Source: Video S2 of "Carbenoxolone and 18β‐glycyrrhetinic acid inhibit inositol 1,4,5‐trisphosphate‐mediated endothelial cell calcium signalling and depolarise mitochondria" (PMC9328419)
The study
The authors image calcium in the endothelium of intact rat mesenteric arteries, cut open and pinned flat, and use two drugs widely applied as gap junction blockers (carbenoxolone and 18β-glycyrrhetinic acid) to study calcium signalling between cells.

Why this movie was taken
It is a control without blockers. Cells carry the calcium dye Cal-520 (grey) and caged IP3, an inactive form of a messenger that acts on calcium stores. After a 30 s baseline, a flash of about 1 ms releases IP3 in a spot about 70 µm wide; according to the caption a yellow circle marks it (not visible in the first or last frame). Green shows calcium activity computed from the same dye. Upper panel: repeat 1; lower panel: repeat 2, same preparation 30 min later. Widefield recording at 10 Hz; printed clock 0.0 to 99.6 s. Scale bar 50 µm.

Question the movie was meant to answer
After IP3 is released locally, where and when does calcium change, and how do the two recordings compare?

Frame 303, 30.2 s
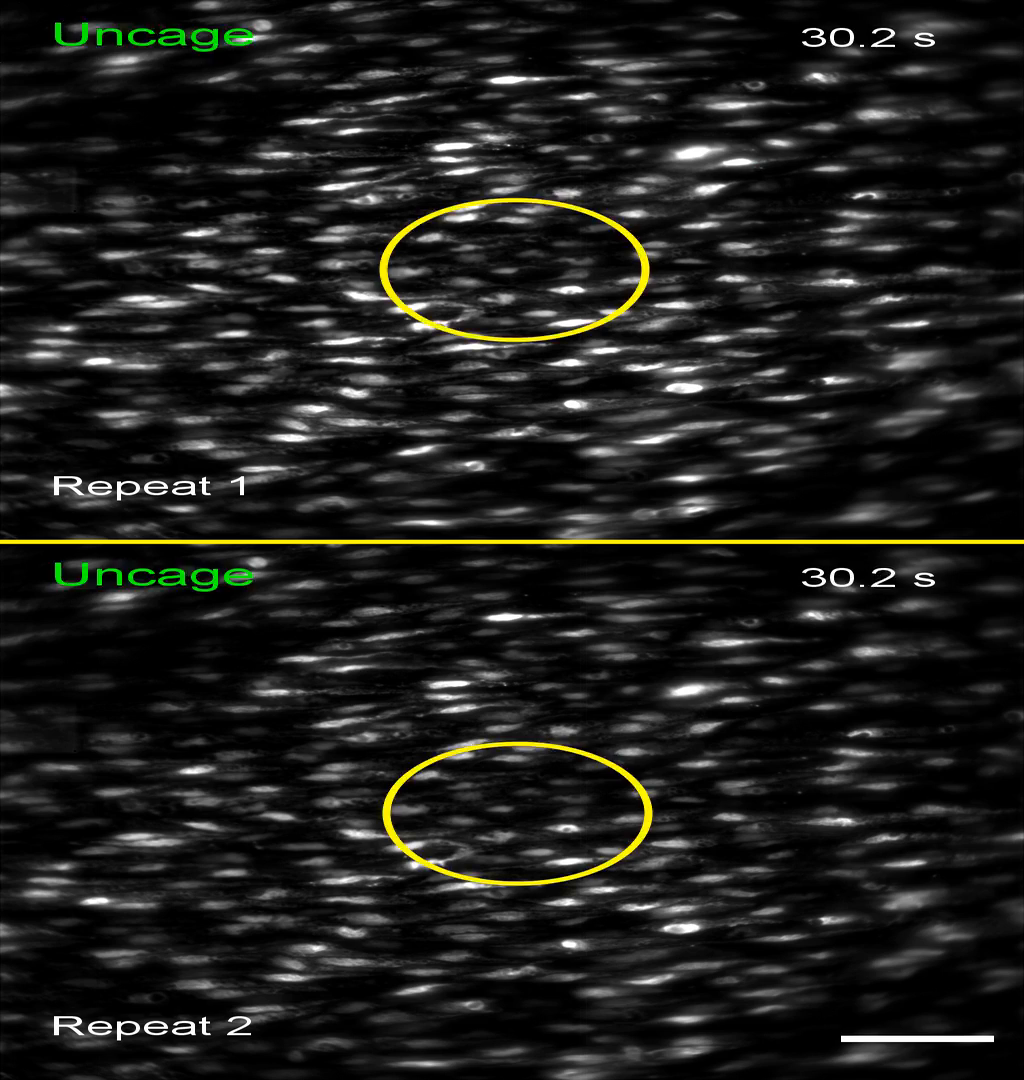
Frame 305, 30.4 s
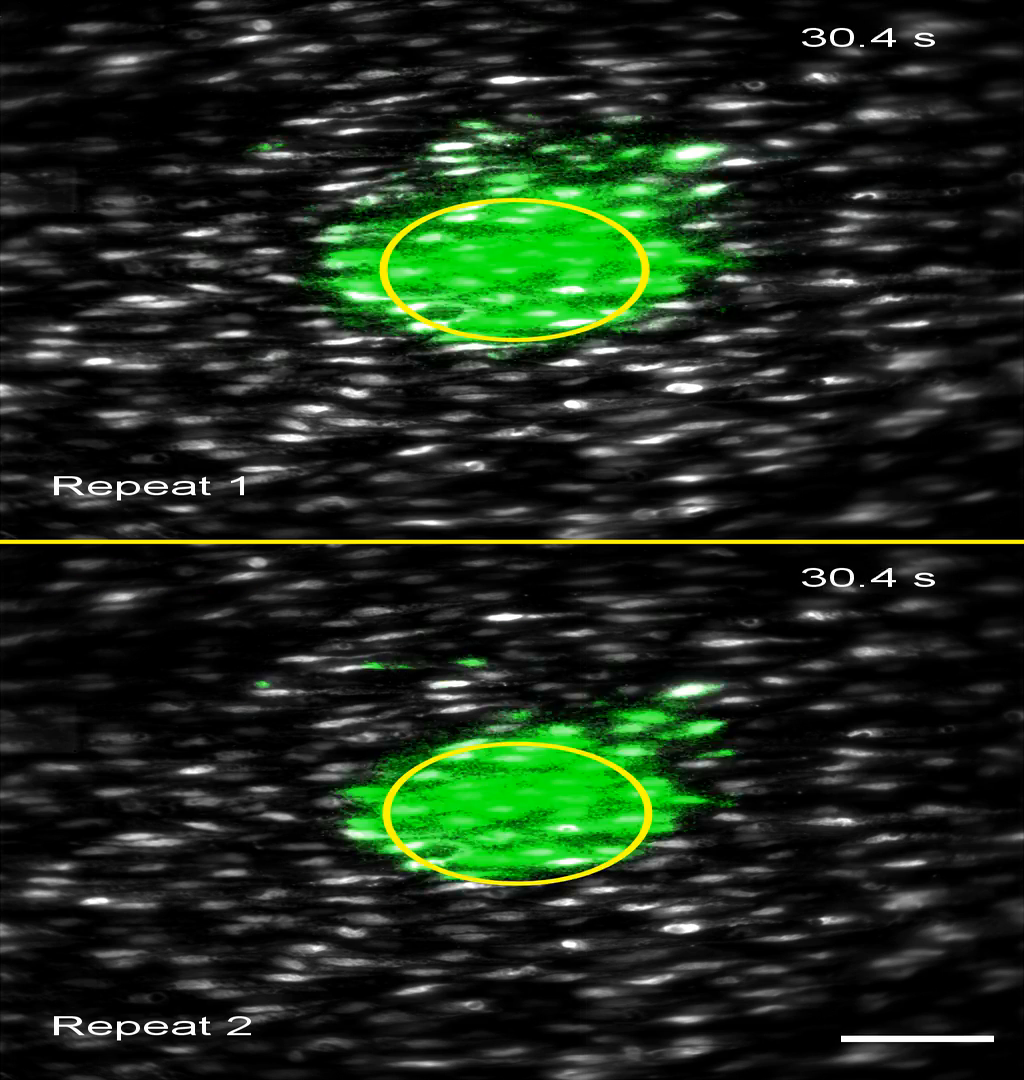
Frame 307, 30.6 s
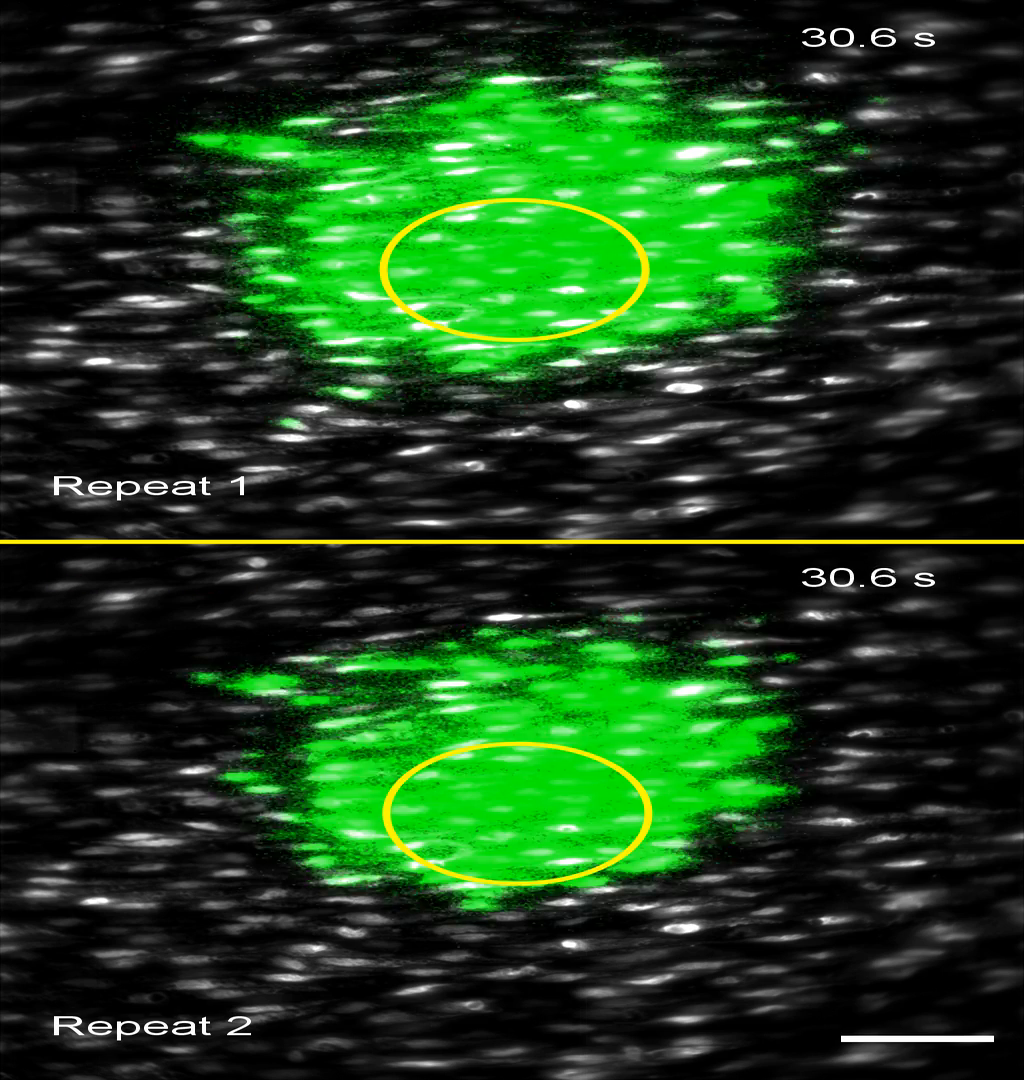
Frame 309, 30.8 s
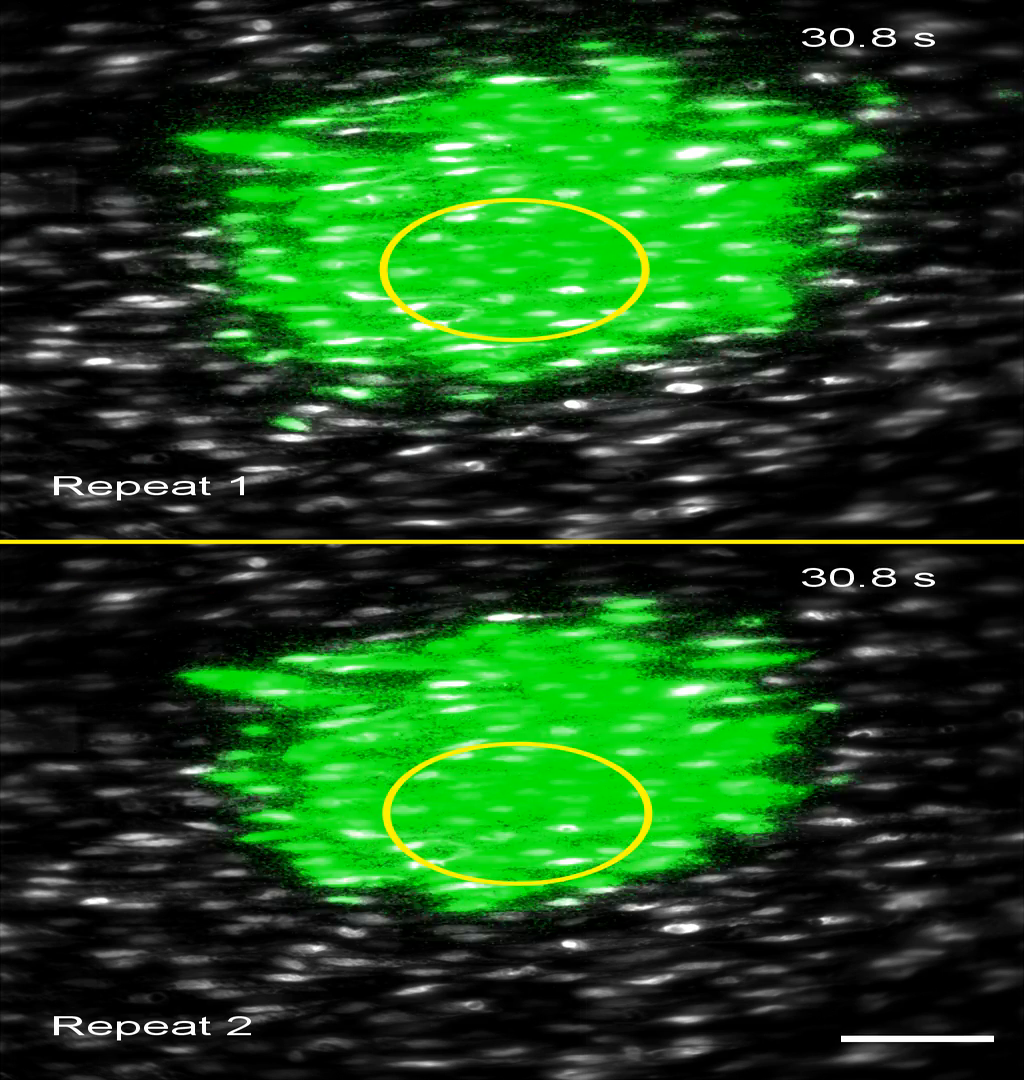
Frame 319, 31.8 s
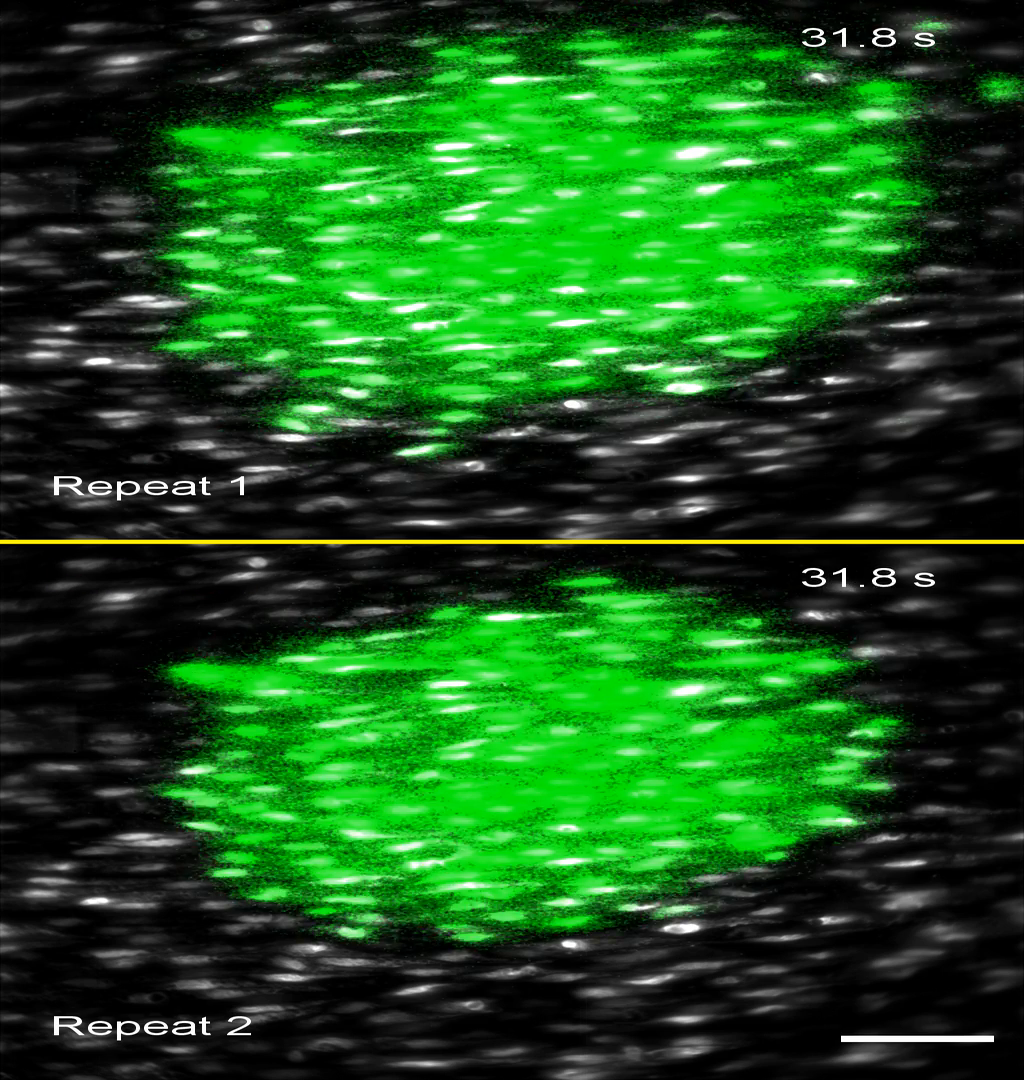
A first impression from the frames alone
The front slows almost to a stall and early on moves faster than free IP3 could diffuse. Seen: rough contact-sheet readings of repeat 1's half-width along the cell axis, using the printed scale bar, give about 67 µm at 30.4 s, 91 at 30.6, 103 at 30.8, 117 at 31.2, 124 at 31.8, 129 at 32.4 and 136 at 33.2 s. The edge gains over 20 µm in one 0.2 s step, then only about 7 µm in the last 0.8 s. Known: a relay with a fixed delay per cell would advance at constant speed, and free IP3 diffusion is too slow for the first steps. Inference: radius rises roughly with the logarithm of time early on. That would follow if each cell received an instantaneous dose falling with distance, with latency lengthening as dose falls. A relay that weakens with each cell remains possible. Readings are approximate and the flash time is uncertain by about 0.2 s.

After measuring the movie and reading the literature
Calcium wave in artery lining rapidly slows down
After a flash releases a calcium-triggering messenger in a spot on an artery's inner lining, the calcium response spreads fast and then slows 15- to 85-fold within about three seconds in all four control recordings; the cause was not tested here, and the paper's own figure already partly plots the slowing.

What could not be tested comes first: the beam profile, latency against flash energy, and blockers of the relay in these same arteries. The movement of the front is therefore seen; its cause is inferred.

The front does what the first reader saw. With the squeezed frames corrected, the active area in repeat 1 has an equivalent radius of 59 µm at 30.4 s, 95 at 30.6, 106 at 30.8, 116 at 31.2 and 122 at 31.8 s, then about 129 at 33.2 s. All 4 of 4 control recordings, from three arteries, slow: 179 to 2.1, 155 to 3.7, 58 to 4.0 and 82 to 5.6 µm/s within about three seconds, though not at every step. Three thresholds and each cell's own half-maximum agree.

A fixed delay per cell fails: a straight line is the worst of four forms in 12 of 12 fits. The logarithm is best in the main artery, but a saturating curve is better in 5 of 6 fits in the other two, so log growth is no fingerprint of a dose law. 'Too fast for free IP3' holds in one artery of three; in the others 280 µm2/s, the in-extract value, fits area radius to about 3 µm if breakdown and cell borders are ignored, and one fit falls below it.

Does each cell simply read its own share of the flash? Probably not over the whole distance. In two of three arteries the first response fills the ring and then expands. In other arteries the same laboratory found that Gq block, or loss of PIP2 supply, leaves the spot response intact while stopping or confining the spread. I favour a weakening relay at about 55%. Against it: in the main artery the first response already exceeds the ring and advances about two cell spacings in 0.2 s, cells at 44-60 µm in repeat 1 are as early as those inside, and some islands appear 24-40 µm ahead. A direct light tail with a relay beyond it gets about 25%. An upward lobe in 4 of 4 recordings is unexplained. Latencies repeat beyond distance (rho 0.49, 53 cell pairs, one artery), which every rival with fixed cell differences predicts.

The source paper describes the wave, and Figure 3b's kymographs and time map plot the slowing; I found no statement of it. Figures 6 to 8, which include related drug experiments, were not opened. The 2025 successor gives mean speeds near 73 µm/s, and a preprint abstract describes slowing and arrest after injury. This is a measured new case of a known pattern: a caution against quoting one wave speed.

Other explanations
1) Direct dose falling with distance for the whole front (first reader): about 10%. For: log-like growth in the main artery; cell latencies repeat (raw rho 0.95; residual rho 0.49, p=2e-4, 53 pairs, 1 artery), though fixed networks or sensitivities predict this too; upward lobe in 4 of 4 recordings, as an uneven beam might give. Against; first frame nearly centred and ring-sized in 2 of 3 arteries; log not preferred in 5 of 6 fits there. 2) Mixed, direct tail to about 60-70 µm and relay beyond: about 25%. For: first frame beyond the ring in the main artery; late sustained response falls to half at 55-75 µm in repeat 2 and GA control. Against: 65-105 µm in repeat 1 of the same artery as repeat 2, and 45-75 in CBX control, so the late footprint is not a stable beam map. 3) Free IP3 diffusion: about 5%. Sharp disc without breakdown needs D 1,187-1,568 µm2/s (area radius) in the main artery, but 528 and 459 in the other two, where D=280 fits to 3.3-3.4 µm; the GA up/down fit gives 238, below 280. So 'faster than free IP3' holds in 1 of 3 arteries. D=10 gives rms 4-33 µm. Hindered diffusion in cells worsens it. 4) Constant-delay relay: worst fit 12 of 12. 5) Extracellular messenger such as ATP: about 5%, not excluded by pixels. Distance versus cells crossed is untestable here: spacing differs only 1.0-1.15-fold by direction.

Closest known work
Nearest opened: PMC12243451 (same laboratory, 2025; text read in part, figures not seen). Same preparation and stimulus; plots distance against activation time, gives average speeds of 73 and 70 µm/s, concludes regenerative IP3 through Gq/PLC and argues IP3 diffusion is too slow. What is left: a time-resolved loss of speed, which may be visible in its unseen Figure 1A. PMC9328419 (source, opened): plots the bending front in Fig. 3b. PMC13738708 (preprint; abstract only): endothelial wavefront after laser injury 'spread rapidly before progressively slowing and terminating' at 197 µm, attributed to ATP diffusion; same shape, different trigger. PMC9941478 (passages opened): IP3 diffusion 280 µm2/s in extract, slower in cells, range 4.5-24 µm.

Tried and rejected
Display threshold as sole cause (three thresholds and own-maximum latency still slow). Repeated or drifting frames: baseline frames differ by only 0.03-0.14 grey levels. Constant-speed fit. Axial versus transverse test: too little spacing contrast. Late plateau as a dose map: disagrees between repeats. Simple beam offset: first frame nearly centred in 2 of 3 arteries, though the upward lobe in 4 of 4 remains unexplained. Not run: 10 Hz timing (even frames unavailable), measurement of the drug panels, beam profile, dose-latency prediction, simulation of a weakening relay. Searches found no usable test of latency against photoreleased IP3, nor the 2024 companion paper.

